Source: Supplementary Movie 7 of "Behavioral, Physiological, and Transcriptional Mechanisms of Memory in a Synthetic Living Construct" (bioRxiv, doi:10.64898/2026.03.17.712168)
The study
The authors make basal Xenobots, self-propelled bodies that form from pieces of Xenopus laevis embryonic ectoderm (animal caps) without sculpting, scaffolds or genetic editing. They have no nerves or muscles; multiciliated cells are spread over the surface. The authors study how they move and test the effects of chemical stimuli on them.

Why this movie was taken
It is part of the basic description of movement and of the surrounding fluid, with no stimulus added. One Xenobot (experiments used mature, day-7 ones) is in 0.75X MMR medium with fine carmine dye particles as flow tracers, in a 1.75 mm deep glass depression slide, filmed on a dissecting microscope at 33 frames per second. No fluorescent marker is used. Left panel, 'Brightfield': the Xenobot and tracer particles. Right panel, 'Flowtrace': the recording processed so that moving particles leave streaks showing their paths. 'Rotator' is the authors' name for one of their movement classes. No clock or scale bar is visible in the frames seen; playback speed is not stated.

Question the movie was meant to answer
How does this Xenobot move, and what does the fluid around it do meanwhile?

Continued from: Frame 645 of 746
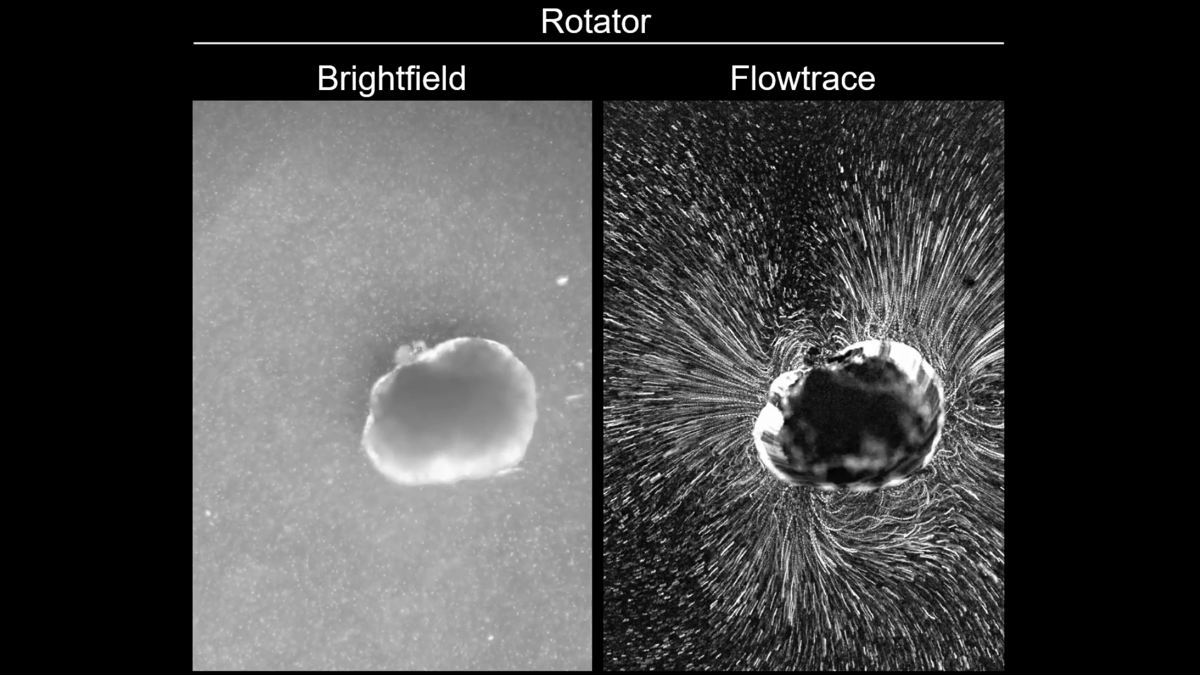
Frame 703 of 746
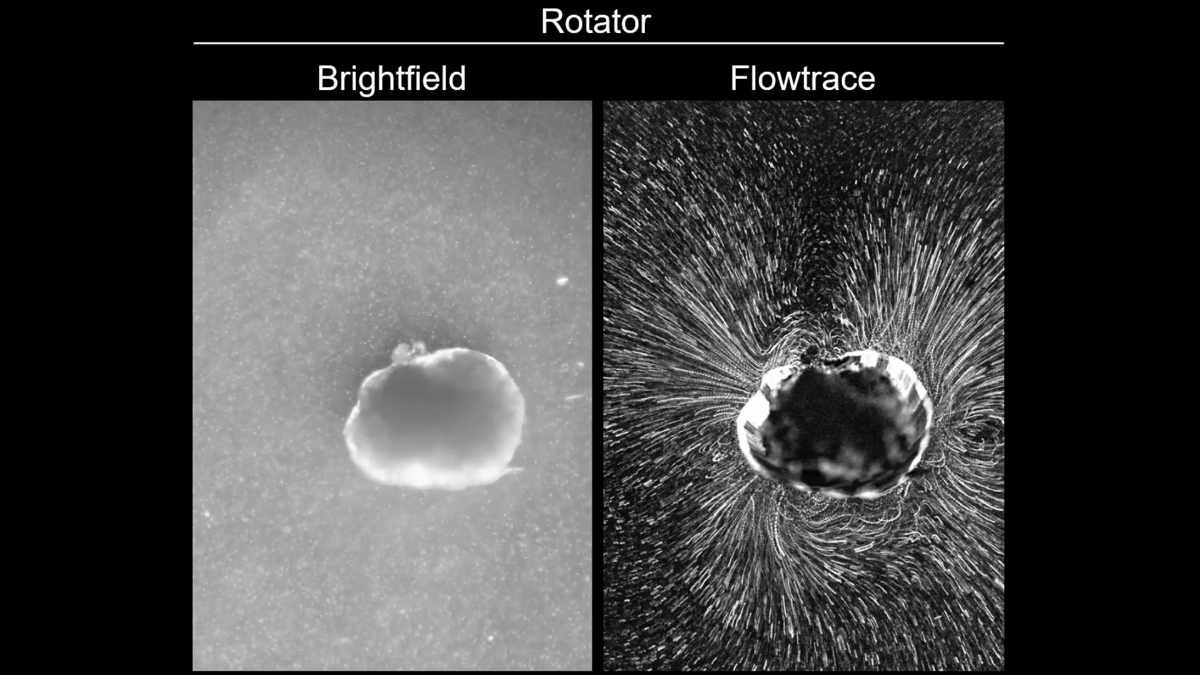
The Xenobot keeps turning clockwise, by roughly another 11°, so its summed ciliary torque has now carried it past 110° without pause or reversal. Its centre again drifts by nearly a tenth of a body length in a short interval while the knob hardly moves, so the faster spin and thrust persist together.

The vortex on the side away from the knob swings round with the tissue, and its closed loops now come into clearer view, partly because the body has moved and no longer crowds it against the field edge. Tracers leaving this end move at only about half their speed of the opening frames within the plane, whereas the inflow and the outflow beside the notch keep theirs. Cilia feeding this outflow may push less, or the stream may tilt out of the plane.

Outside the notch, the arches around the knob persist and the slow zone stays wedged between the inflow shoulder and the outflow at the nearby end. Opposite the notch, the curls lie flat beside the flank outflow. The turn shows no slowing, so none of these local changes lowers the total torque noticeably.

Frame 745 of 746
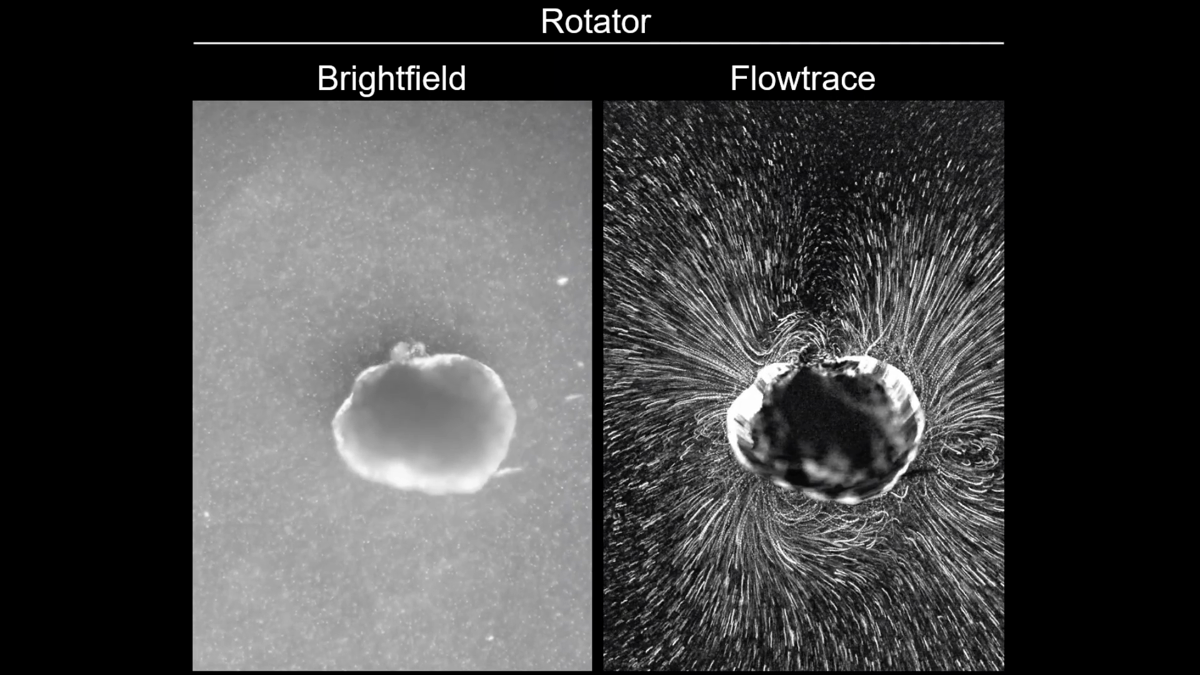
The Xenobot keeps turning clockwise to the end, by roughly another 7–8° over this shorter interval, so its ciliary torque has carried it through about 120° without visible pause or reversal. Its centre drifts by about a twentieth of a body length, pulling the rim away from a stationary sliver in the dish that it had been touching or overlapping, while the knob stays put.

The drift direction has itself turned over the movie, by somewhat more than the body. This broadly fits a net thrust carried round with the tissue, which, combined with a torque, would make the body circle around a point near the knob. A light anchor there would give a similar path and remains possible.

The vortex on the side away from the knob moves round with its stretch of surface, and the slow circulation outside the notch persists between the inflow shoulder and the outflow at the nearby end. The arrangement of ciliated cells therefore probably sets both the flow and the turn, although single cilia were never resolved.

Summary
This Xenobot's body is frog embryonic ectoderm with no muscle or nerve, so its thrust presumably comes from multiciliated cells beating at its surface. Where viscosity dominates, motion follows the sum of their forces. Here that sum is a clockwise torque plus a small thrust. From frame 1 to 745 the body turns by about 120°, in every interval sampled and with no visible pause or reversal, and the large vortex turns with it to within about 10°. The turn quickens by about a third, frame for frame, from the first 250 frames to the last 150, and the centre's drift by nearly half. If each recorded frame plays once, the movie lasts about 23 s, but playback speed is not stated. The body centre swings along an arc of most of a body length around a point near the knob. Water enters over the shoulder between the notch and the vortex end and leaves at both ends and from the flank opposite the notch. One clump reaches this shoulder around frame 431, and one, perhaps the same, slides off it around frame 501 and is expelled at the vortex end by frame 561.

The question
The Xenobot rotates without pause while its centre follows a curved path, so it does not spin in place. Frames 1, 259, 467, 589 and 745 show this clearly against stationary specks. The fluid moves in a pattern fixed to the tissue: one inflow, three outflows, and slower circulations between them, including the large end vortex, the flank curls and the slow zone by the knob. Tracers in the unprocessed view give the directions, and the authors' velocity map of what looks like the same Xenobot (Supplementary Movie 8) shows the same zones, peaking near 80 µm/s. The movie answers the movement question clearly and the fluid question well within one plane; flow above and below is unseen, and this movie itself shows no time or length scale. It does not show the ciliary cause directly.

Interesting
First, inflow, outflows and vortex keep nearly the same positions relative to the tissue through about 120°. This probably means that ciliated cells hold a stable arrangement and beat direction, though body shape also contributes. I am confident of the co-rotation, less of the cause. Mapping cilia and basal-body orientation in the same Xenobot, then modelling its flow, would test this.

Second, the turn and drift quicken while the outflow at the vortex end, measured in the plane, falls to about half and the inflow and the outflow by the notch hold steady. Beating there may weaken and shift the balance of forces, or the body may tilt, sending that stream out of plane and changing its drag near the dish. I am fairly confident of the quickening, less of the outflow, which varies and is partly cut off by the field edge. Flow measured in several planes with high-speed imaging of cilia would separate these.

Third, the knob is granular and two-lobed from the start, turns with the body and sits in slow water beside the pivot. It could be ectoderm, or loose cells, mucus or dye held in the slow circulation; it might also touch the dish lightly. I am unsure. Side-view imaging, staining for nuclei and mucus, and removing it while tracking the path would separate these.

